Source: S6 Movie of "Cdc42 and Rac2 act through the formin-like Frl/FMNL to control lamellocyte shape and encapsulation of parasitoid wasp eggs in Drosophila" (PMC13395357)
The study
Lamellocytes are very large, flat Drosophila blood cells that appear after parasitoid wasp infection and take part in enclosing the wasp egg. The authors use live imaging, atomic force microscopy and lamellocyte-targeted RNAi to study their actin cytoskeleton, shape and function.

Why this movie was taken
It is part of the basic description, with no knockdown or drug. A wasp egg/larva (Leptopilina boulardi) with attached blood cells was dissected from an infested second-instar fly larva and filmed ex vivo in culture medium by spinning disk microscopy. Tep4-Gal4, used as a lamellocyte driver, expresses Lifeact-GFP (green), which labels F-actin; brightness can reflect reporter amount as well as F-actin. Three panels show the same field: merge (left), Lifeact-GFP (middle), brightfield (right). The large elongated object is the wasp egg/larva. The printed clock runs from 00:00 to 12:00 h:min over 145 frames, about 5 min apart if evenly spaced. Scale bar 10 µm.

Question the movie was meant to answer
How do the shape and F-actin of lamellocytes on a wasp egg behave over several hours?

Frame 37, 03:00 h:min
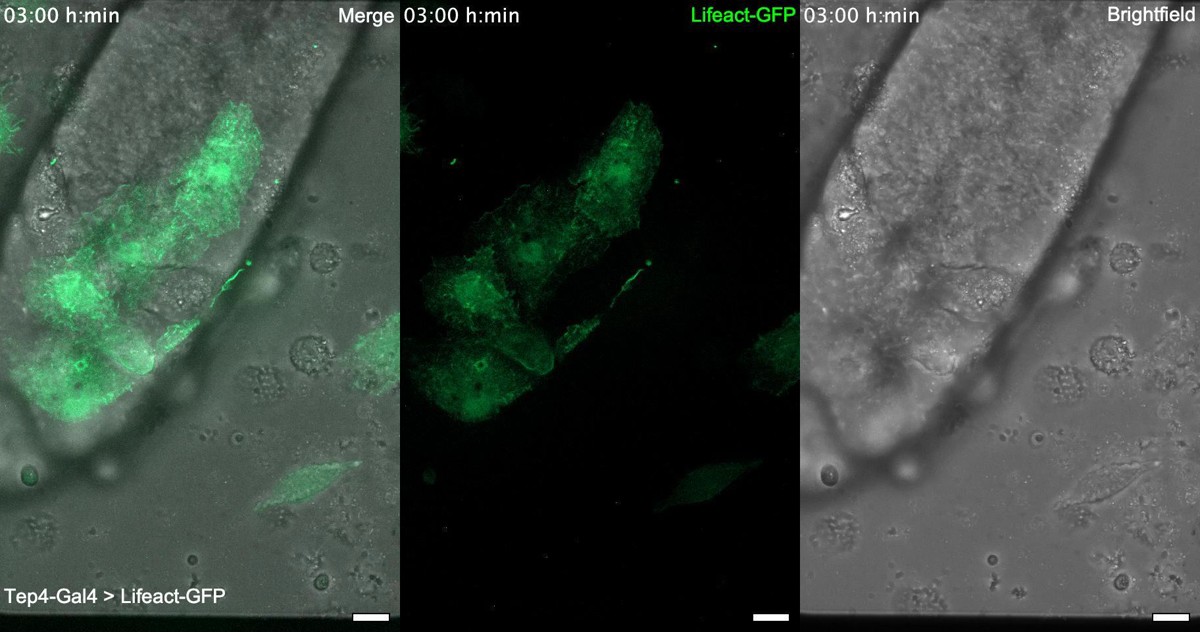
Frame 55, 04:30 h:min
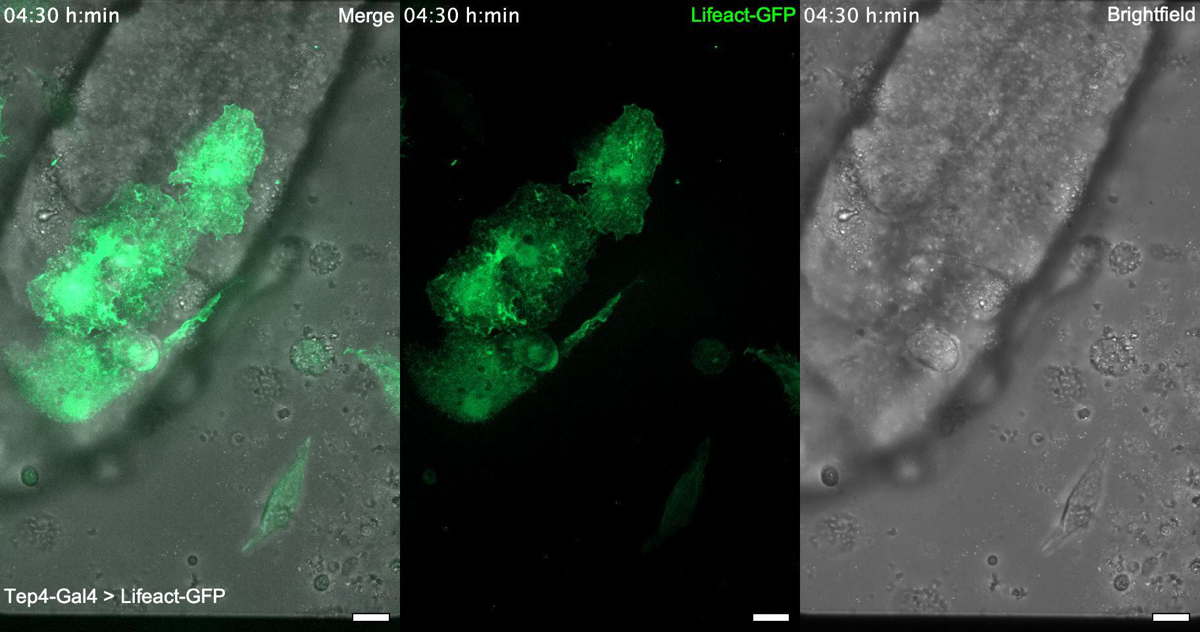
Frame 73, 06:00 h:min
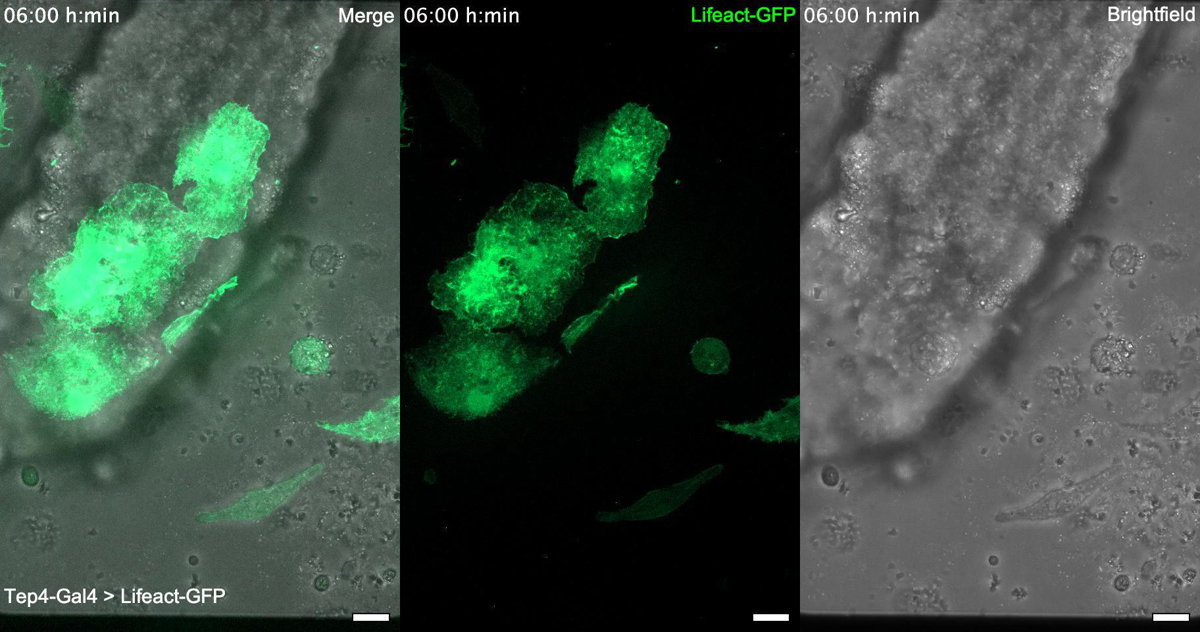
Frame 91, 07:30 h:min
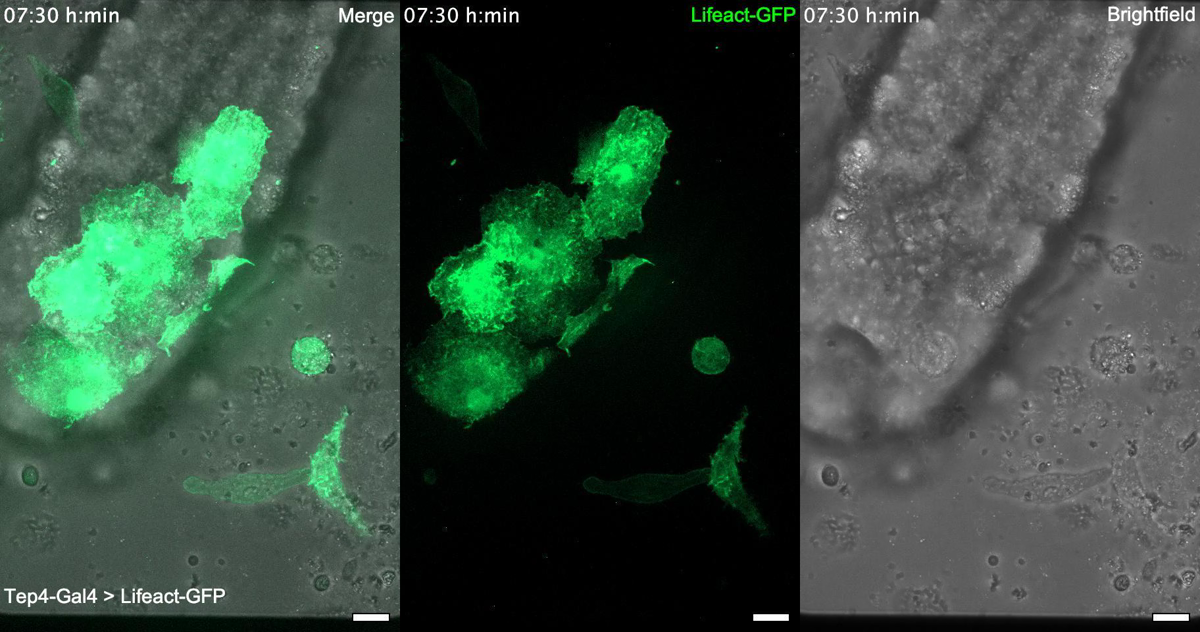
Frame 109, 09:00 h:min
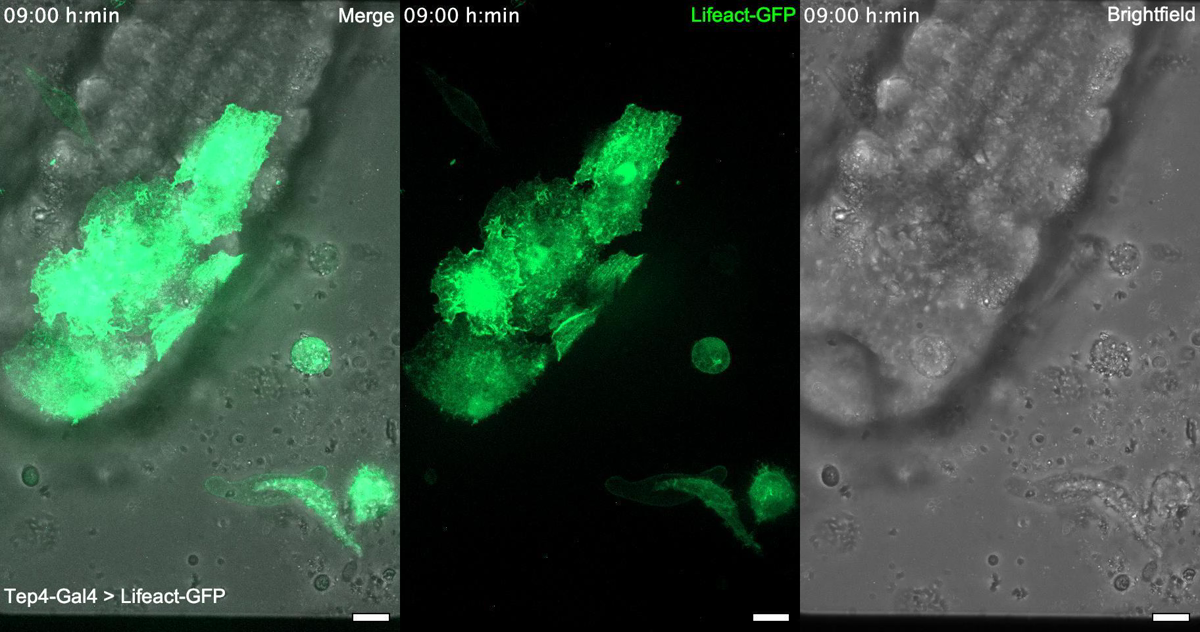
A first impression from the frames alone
Lamellocytes stay put while the parasitoid slides and withdraws, so some may be gripping the dish or a stationary outer layer rather than the moving wasp surface. Seen: the parasitoid shifts sideways near 02:10, and its tip draws back by tens of micrometres after about 05:10. The bright centres of the tip cell and the isolated cell keep almost the same field positions from 00:00 to 12:00. A small dark round body that overlaps the parasitoid tip at the start keeps its place and is left in the medium once the tip withdraws, so things at the focal plane can appear on the wasp without being carried by it. Inference: these lamellocytes may be sandwiched between wasp and coverslip and spread on the glass, or may grip an egg envelope inside which the larva moves. The first reading would change what 'on a wasp egg' means for every shape result here; the second would show that the capsule mechanically ignores the movements of its prisoner.

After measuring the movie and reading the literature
Attached blood cells lag a withdrawing wasp
In two films the end of a parasitoid wasp draws back by about 10–30 µm and most of the blood cells followed at that end do not go with it, but the films cannot tell whether those cells hold on to a thin layer around the wasp or to the dish.

What cannot be tested comes first: no z-stack, envelope marker or non-adhesive dish is available, so these films cannot decide between grip on an outer layer and grip on the glass.

A parasitoid wasp egg was filmed for 12 hours with fly blood cells on it. The first reader said that the cells keep still while the wasp moves. I find two separate movements, and the claim fails for the first.

Near 02:10 the whole wasp shifts. Body texture moves 3.0-5.4 µm, glass debris at most 0.3 µm, and 6 of 6 labelled targets on the wasp move 1.3-8.3 µm. The edge cell follows the outline; central nuclei lag. The dark body left in the medium is fixed debris, and rafts visible under the wasp place the focal plane at the glass.

From about 05:05 the tip withdraws 13.5-14 µm at two positions and about 28 µm further left. The one tip cell does not follow: its edge hardly moves and its nucleus drifts 3.8 µm the other way. One bead out of the glass focal plane moved 8.4 µm in the first event but about 1.5 µm in the second. The old edge leaves a second faint line. This suggests, without proving, a thin layer that moved with the wasp and was then left behind.

In the companion film S5, a furrowed body pulls away from a smooth contour. Three of four tip nuclei do not follow an edge that retreats 9-24 µm, and end outside it; the fourth partly follows. Other nuclei move several micrometres, some with the body, so cells are not locked in place. S6 alone is weak: withdrawal uncovers its tip cell by only about 2 µm.

The layer's identity and the cause are untested. Eggs were removed at 24 h and hatching is reported at 30-32 h, so beginning hatching is plausible; degeneration in culture is equally open. Grip on the glass remains a strong rival, since the coating of egg chambers is not stated.

The source paper does not mention this in the text read, and Fig 1G' omits brightfield. The nearest paper opened, PMC4945071, filmed blood cells on such eggs and reports the hatching time. What is left as new is only the description of cells not following the withdrawing wasp, in one film each of two reporter lines.

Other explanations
1. Cells on the underside are held by the glass: about 40% as the main reason, and likely a contributor for central cells.
FOR: brightfield is focused at the glass, and debris rafts on it show beneath the wasp. Central nuclei moved less than the body in the step (1.3-3.2 against 3.0-5.4 µm). Chambers for isolated cells were Concanavalin A-coated; coating for eggs is not stated.
AGAINST: 6 of 6 labelled targets moved with the wasp at 02:10 while glass debris did not; one bead above the glass also stayed behind later.

2. Focus drift or optical change of the silhouette: about 5%. S6 debris stays sharp and the outline splits rather than only shrinking. S5 fixed features moved about 10 px (4.5 µm) early, then 1 px between frames 5 and 15 (match 0.63). S5 frames 19-22 are blurred and not counted.

3. Cells move on their own and happen not to follow: about 5% as the whole cause, though sideways motion of 5-9 µm shows that some of this occurs.

4. Splice, duplicate or registration error: rejected.

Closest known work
Nearest: PMC4945071 (Anderl 2016; passages opened). Same: hemocytes on isolated L. boulardi eggs filmed in a glass-bottom dish; a thin electron-dense layer is described on the chorion; hatching at about 30-32 h. Its S1 Video caption says dissected at 16 h and filmed for 14 h (to about 30 h); the figure legend gives 14 h to 26:55. We did not see that video. The passages read do not describe cells failing to follow a withdrawing wasp; that description is what is left as new.
PMC11719603 (passages opened): live L. boulardi were free of hemocytes; compatible, but not a film of separation.
PMC3095607 (search result only): integrin needed for lamellocyte adhesion to the capsule around L. boulardi eggs.
PMC5570067 (search result only): newly emerged bee larvae stay loosely covered by the chorion.

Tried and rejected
Fixed-template tracking on the body failed as its texture changed; matching before and after the step was weak (0.12-0.26); short chained tracking was used instead. The tracked raft under the wasp drifted onto body texture. The S5 dark-disc shift estimate was unreliable. Two of four S5 nucleus tracks from frame 1 had a bad step (match 0.66 and 0.51), so the count comes from frames 5-15 with every match at least 0.85. S5 edge detection fails at x=125 and 135 in frame 5; those columns are not used for retreat. My first draft said that D stays within 2.4 µm; the template gives 3.8 µm away from the withdrawal, so 'stays put' became 'does not follow'. The stationary dark body is at the glass plane and says nothing by itself about the labelled cells.

